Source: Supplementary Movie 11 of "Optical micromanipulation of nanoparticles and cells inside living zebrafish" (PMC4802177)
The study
The authors use optical tweezers (a focused 1,064 nm laser) inside living, anaesthetised zebrafish larvae to try to hold and move injected particles, injected bacteria and the fish's own cells, while imaging them.

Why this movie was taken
It is a proof of principle with bacteria. Mycobacterium marinum, a rod-shaped fish pathogen carrying DsRed, was injected into the posterior cardinal vein at 48 h post fertilization. A blood vessel region with very slow flow (slowed with tricaine) was chosen, and the operator used the trap to bring a bacterium to the endothelium lining the vessel. The fish line is not stated for this movie. Single panel, greyscale transmitted light; no fluorescence colour is visible in the frames supplied. The trap laser is not marked in those frames. Playback is 2x real time; the experiment lasts about 2 min, with three jumps of about 2 s where recording was restarted. No clock or scale bar is printed in the frames supplied.

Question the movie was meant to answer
Can a single bacterium be manipulated with optical tweezers inside a living vertebrate, and what do the bacterium and the surrounding cells do meanwhile?

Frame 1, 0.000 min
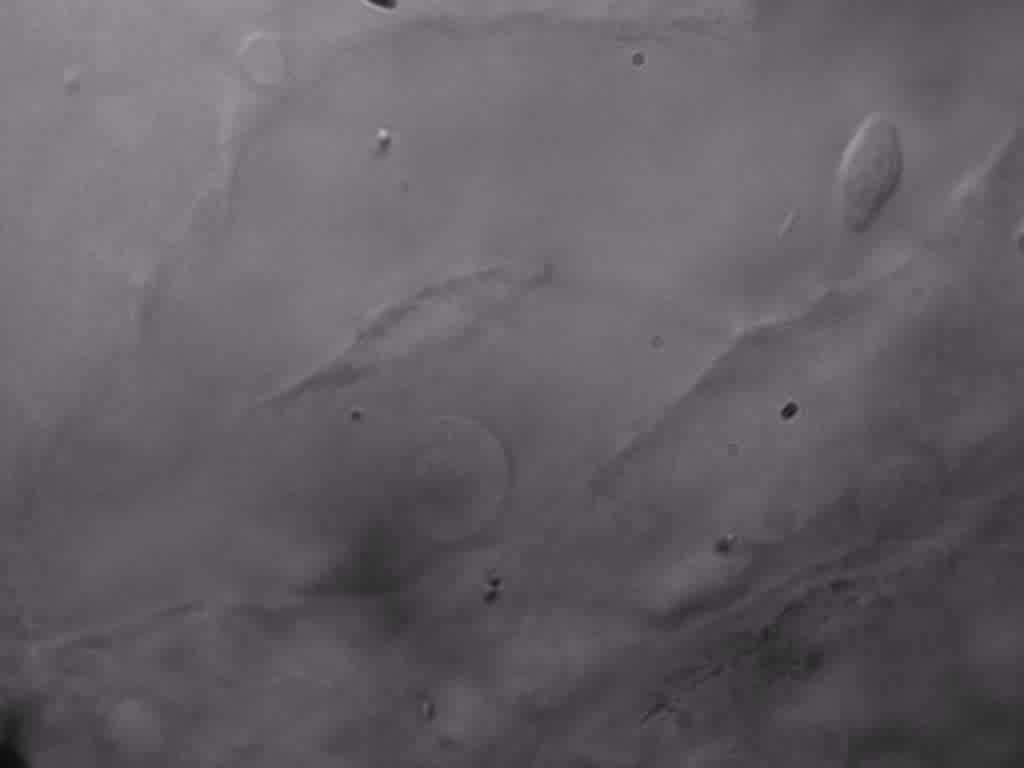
This is a vein region in a living zebrafish larva, where a single sheet of thin endothelial cells separates blood from the surrounding tissue. The heart normally sweeps nucleated red cells and plasma past this lining, and bacteria in the blood can touch it, adhere to it, or be engulfed by macrophages or by the endothelium itself. Tricaine has slowed the flow here, so drag on a bacterium should be low enough for a laser trap to compete with it. The experiment asks whether the trap can hold a Mycobacterium marinum and press it to the wall, and whether the bacterium then stays.

At the start, the lumen is open and sparsely filled. Thin, wavy endothelial borders outline it, and a spindle-shaped profile within it is probably an endothelial cell or a tissue strand between channels. One oval cell with a visible central nucleus is probably a red cell, sharp enough to suggest little flow. Beside it lies a slender rod about a quarter of its length, roughly 2–3 µm if the cell is of typical size, which fits M. marinum and makes it the likeliest bacterium. It lies free of the wall. The compact dark specks cannot be identified from one frame; some may be dirt on the optics. Trapping cannot yet be judged.

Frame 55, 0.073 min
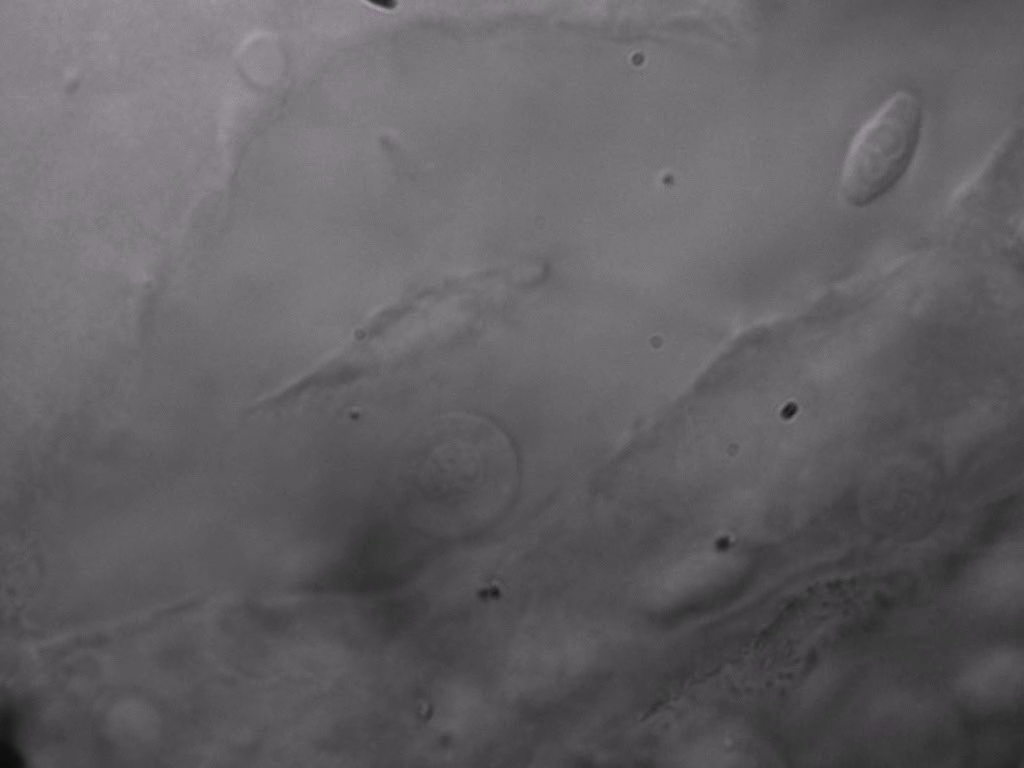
The likely bacterium is now probably in the trap. The slender rod beside the red cell gives way to a compact dot near the same place, as expected if a trapped rod swings its long axis along the beam and is seen end-on. After hovering there, it travels into the open lumen, covering about one red-cell length in roughly 1.5 s, then pauses.

Mycobacteria lack flagella, so swimming is unlikely. Bulk flow is also a poor explanation: the red cell shifts, tilts and drifts back a little without following, and another small rod across the lumen changes orientation but stays nearly in place, probably tumbling by thermal motion. Selective transport followed by a pause therefore points to the laser, although the trap is unmarked and the rod-to-dot identity is inferred.

The bacterium has not reached endothelium, and the vessel lining shows no clear response. A rounded cell near the lower wall shows its internal structure better, perhaps only through a focus change.

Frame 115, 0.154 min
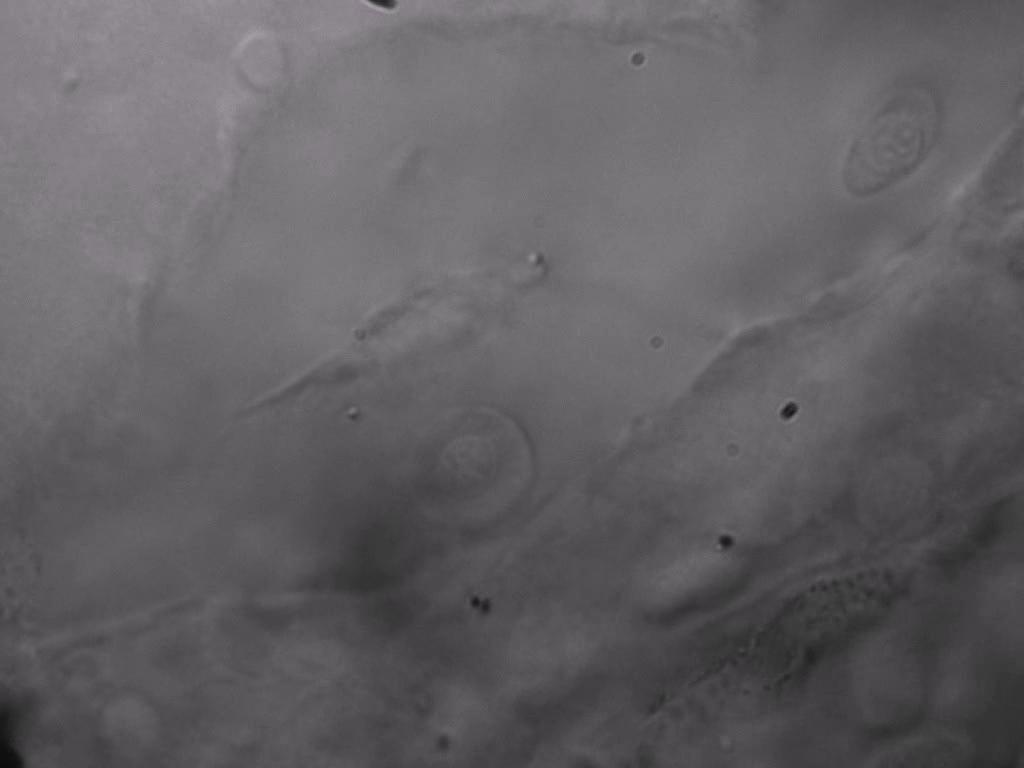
The bacterium is being carried to what is probably endothelium. After a short hold in the open lumen, the end-on dot travels a little over one red-cell length in about 3 s, slows, and stops at the blunt tip of the spindle-shaped profile, where it stays for the rest of the interval. Flow again does not explain this path: the second small rod turns and tumbles near its original place, and the red cell shifts only slightly. Directed transport by the trap is therefore more convincing than before.

Arrival is not yet adhesion. The laser may still be holding the bacterium, and overlap in this view does not prove contact in depth. The dot also brightens as the red cell fades, which fits a refocus, perhaps to bring the bacterium to the tip's depth. The spindle neither retracts nor wraps around it, so no uptake is visible; a few seconds would be very short for engulfment.

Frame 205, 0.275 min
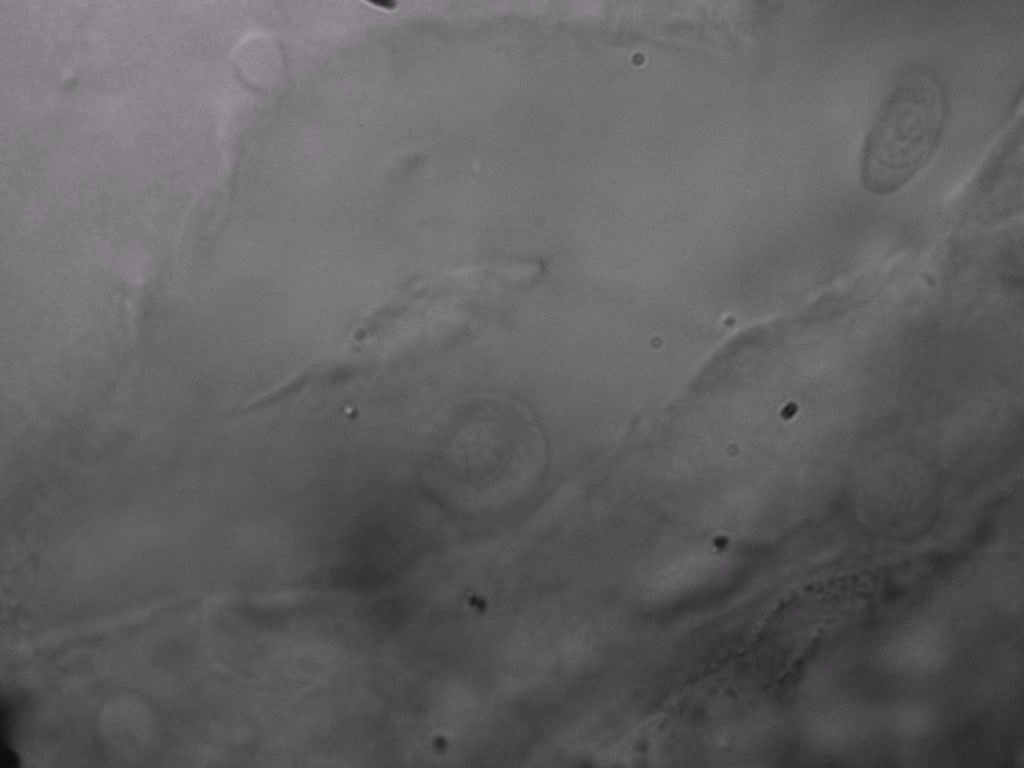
The bacterium did not stick to the spindle tip: it leaves without visibly tugging the tip and crosses the lumen to the endothelium of the opposite wall. The spindle was therefore a stop on the way, and any contact there was too weak to resist the trap. The dot covers about one and a half red-cell lengths in under 4 s, pauses beside the lining for at least a second, then backs off slightly and moves along the wall to a bulge.

This stop-and-turn path fits steering better than drift, since the red cell only tilts and shifts slightly. Pale rounded profiles come and go in the tissue beyond the wall, perhaps blood cells moving in a neighbouring vessel, so the calm may be local.

The bacterium's continued mobility argues against firm adhesion to this wall so far. Its bright-to-dark changes suggest it shifts depth relative to focus, so true contact remains unproven. The lining shows no clear indentation, protrusion or uptake.

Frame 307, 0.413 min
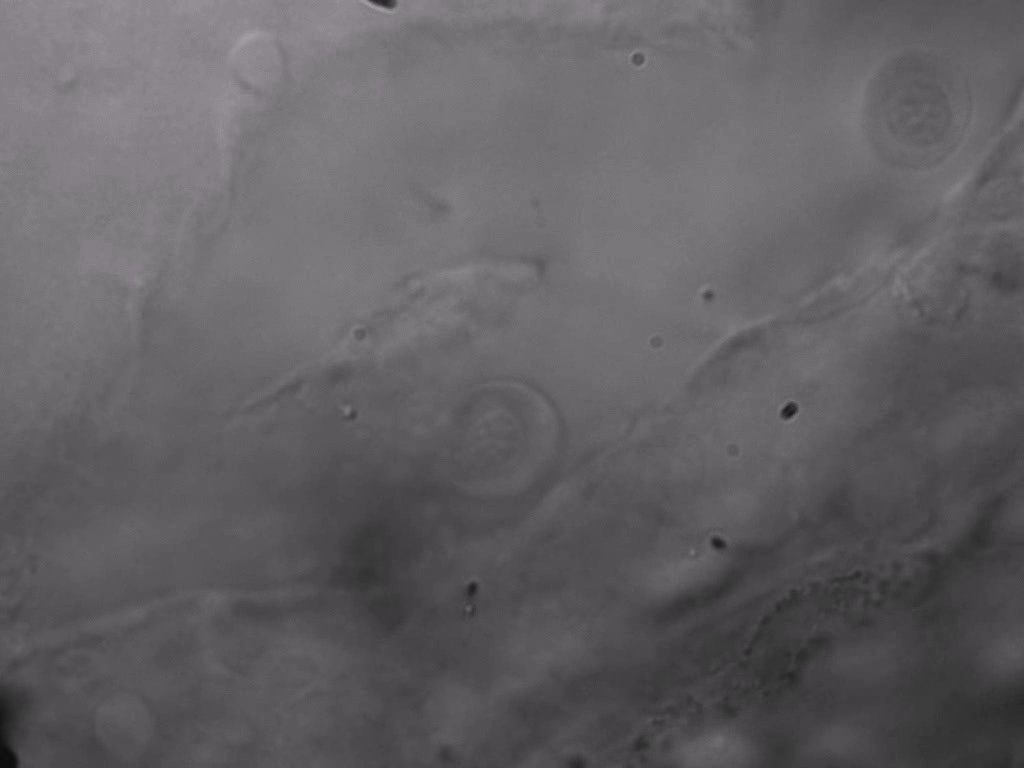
The bacterium again fails to stay at the endothelium. It leaves the bulge within about 1.5 s, moves roughly a third of a red-cell length into the lumen, then holds almost still and end-on for over 5 s. No tether or pulled-out membrane is visible, so brief proximity has not produced a strong bond, though its depth relative to the wall remains unknown.

The untrapped rod across the lumen makes a useful control: it swings from side-on to end-on and back while drifting slightly. The red cell likewise turns from narrow to nearly round, showing its disc face. Both are loosely suspended, so the bacterium's steady position and orientation fit confinement by the trap.

A textured, rounded profile appears beside the wall beyond the bulge, perhaps a leukocyte or red cell moving into view; nothing shows it responding to the bacterium. One dark speck near the lower wall reorients into a doublet, so it is probably a particle or bacterial pair in the tissue rather than dirt.

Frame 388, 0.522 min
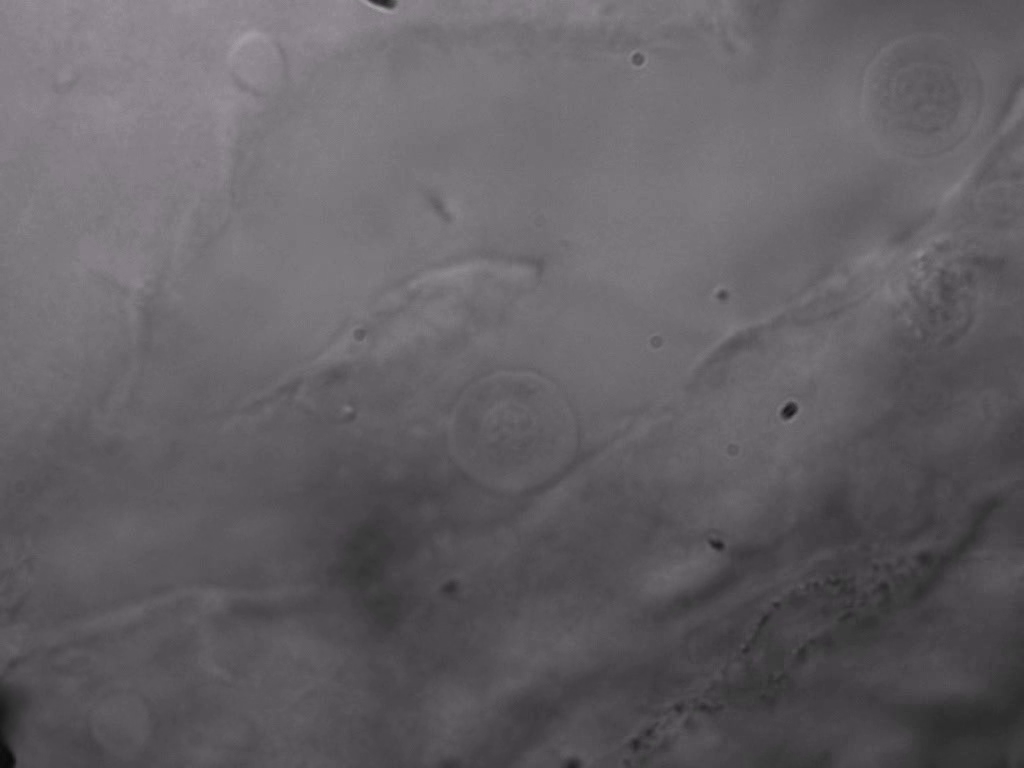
The bacterium stays confined for about 5.5 s, then shifts within a second by roughly an eighth of a red-cell diameter back toward the endothelium. This stop-then-step motion fits the operator beginning another approach. It remains end-on and clear of the lining, so adhesion is not yet being tested.

Its neighbours show what loose suspension looks like. The red cell turns fully face-on, showing its round outline and nucleus, and drifts slightly, as does the second red cell near the far wall. The untrapped rod keeps tumbling. The doublet near the lower wall drifts steadily and turns into a single dot, so it is more likely a free particle or bacterium in fluid than one lodged in tissue, as I suggested earlier.

Beyond the bulge, the rounded profile becomes clearer and coarsely granular, which favours a leukocyte, though a defocused red cell remains possible. It sends nothing visible toward the bacterium, and the lining shows no response.

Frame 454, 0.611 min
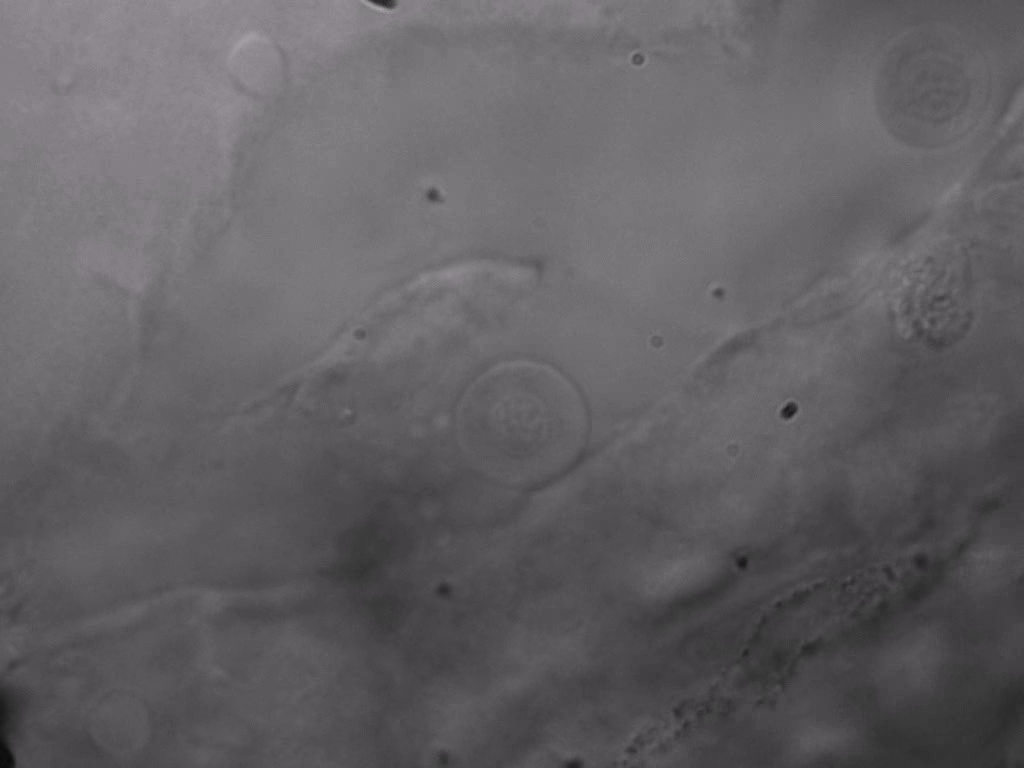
The trap is now simply holding the bacterium. Over about 5 s it stays end-on in the lumen near the bulge, shifting by no more than about 3% of a red-cell diameter, so the approach I suspected last time does not continue. The untrapped rod swings from side-on to end-on and drifts nearly a tenth of a red-cell diameter. The two red cells shift by a similar amount. The dark particle near the lower wall moves about a quarter of a diameter, then almost stops, perhaps near a surface. Their different directions argue against one strong shared current and suggest weak local flow plus thermal motion, against which the trap needs little force.

The rounded cell beyond the bulge now shows coarse granules throughout and no clear central nucleus, unlike the red cells. A granulocyte or macrophage is therefore more likely, although part of the change is probably focus. It extends nothing toward the bacterium, and the endothelium remains unchanged. A few seconds is too short to rule out a later response.

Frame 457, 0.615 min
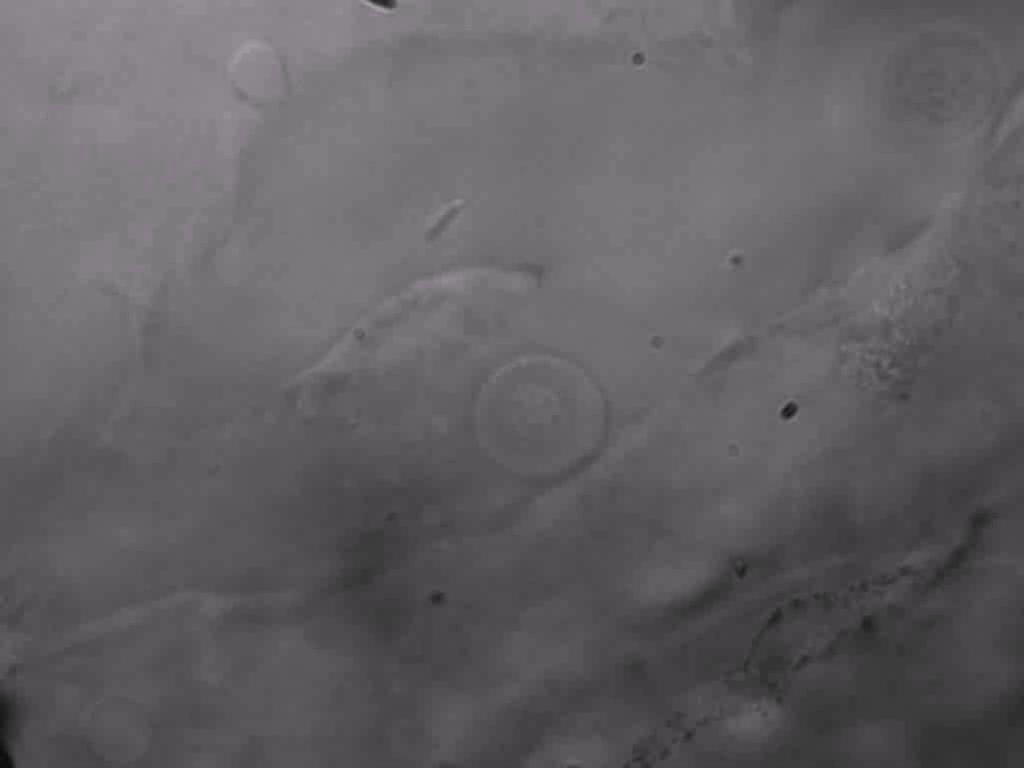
This change is almost certainly one of the ~2 s recording gaps. Several cells and particles change position at once and the fine tissue detail comes into focus differently, too much for the roughly 0.2 s between labels. The path in between is therefore unseen.

The granular cell beyond the bulge is now drawn out along the vessel wall: one granule mass lies about where the cell was, and a second, rounder one lies farther along, joined to it by a narrower stretch. The front edge is about 0.6 red-cell diameter ahead of its previous place. A leukocyte pouring its granules into a new lobe would look like this, but about 3 µm/s, if a red cell is 10 µm, is very fast: neutrophils in uninjured larvae elsewhere wander at about 0.1 µm/s on average (PMC8453019). The new focal plane therefore probably also reveals a part of the cell that was out of focus. The lobe runs along the wall, and no extension reaches the bacterium.

Across the gap the bacterium stays in the lumen and end-on, displaced by about 0.3 red-cell diameter, mostly along the endothelium and slightly away from it. That fits continued trapping and rules out firm attachment where it was. The untrapped rod has swung back to side-on and, like the red cell, has shifted by less than a quarter of a diameter, consistent with weak flow and tumbling. The lining shows no clear response.

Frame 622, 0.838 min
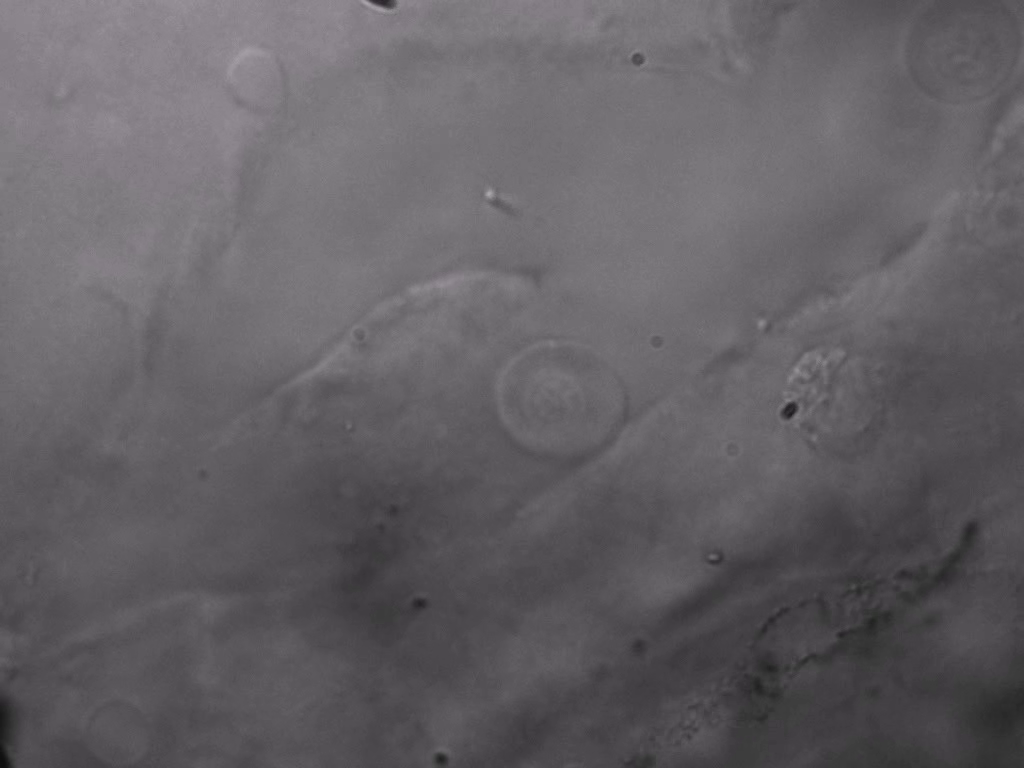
The operator presses the bacterium to the endothelium three times, and each of the first two contacts fails to hold it. It first crosses just over half a red-cell diameter to the lining next to the bulge in about 2.5 s, stays a second or so and backs off; it then makes a briefer touch about 2 s later, retreats into the lumen, and waits there end-on for nearly 3 s. A third approach brings it to the wall again, where it brightens. This press-and-withdraw rhythm is hard to explain by flow and supports steering; contact in depth is still unproven, and the lining shows no uptake.

Meanwhile the granular cell gathers itself together and crawls. Within about 4 s the granules left in its rear mass drain into the front one, and over the whole interval the body advances roughly 0.4 red-cell diameter along the far side of the wall until it lies opposite the bacterium. At an assumed 10 µm red-cell diameter, that is about 0.3 µm/s, fast for a leukocyte. Its granules end gathered at the front with a smoother area behind, so it is polarised or turning. The red cell drifts another way, making shared flow less likely, though local flow could still roll it.

Attraction to the bacterium is only a guess. The dark speck at the cell's edge never moves, so it is probably dirt, not prey.

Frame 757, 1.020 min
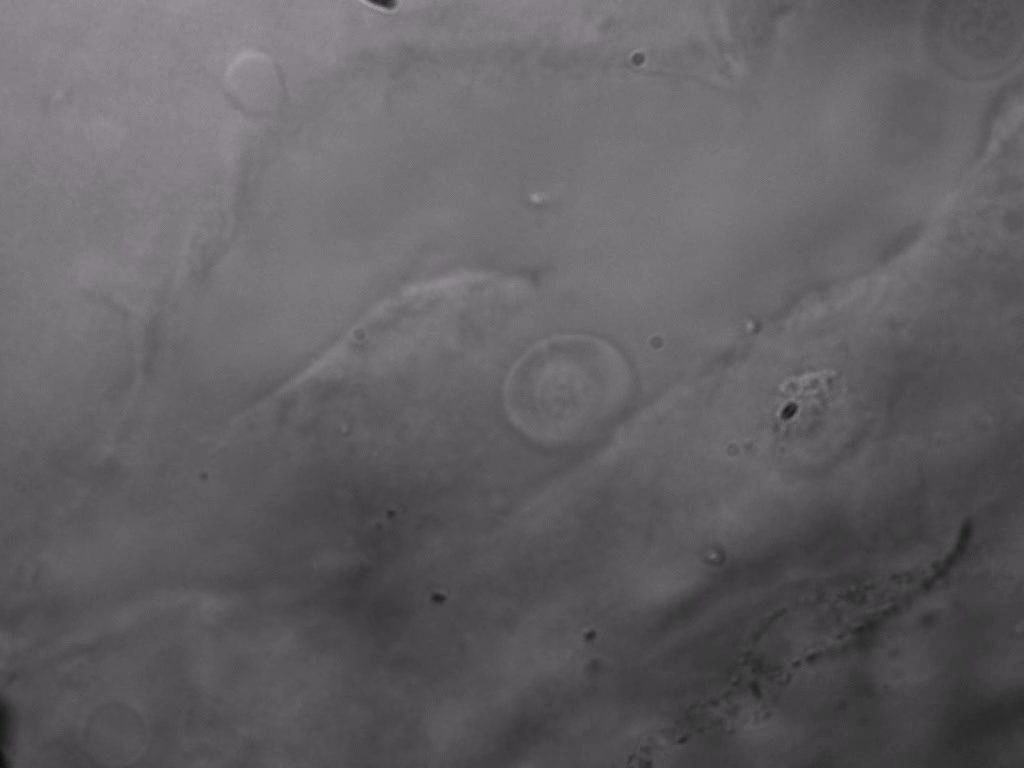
The trap now keeps the bacterium close to the endothelium for longer, but still without clear adhesion. It leaves the wall twice first: it backs off by nearly 0.2 red-cell diameter, touches the lining again for about a second, then retreats by a similar amount and waits in the lumen for over a second before returning. The brightening at the wall was therefore not firm binding. For the last 5 s or so it stays beside the lining, shifting by only about a tenth of a diameter while switching between bright and dark, probably as it tilts or changes depth. Without a release from the trap, laser confinement and weak surface contact look the same. The untrapped rod meanwhile wanders, with net drift of over a third of a diameter, and the lining forms no visible cup.

The granular cell stops closing on the bacterium. Its granules cluster nearest the wall while its smooth body swings round behind them, moving roughly parallel to the wall and slightly away from it. Turning or rolling explains this better than pursuit, which weakens the attraction idea. Its outline also fades, probably as it leaves focus, so the smaller granular area need not mean contraction.

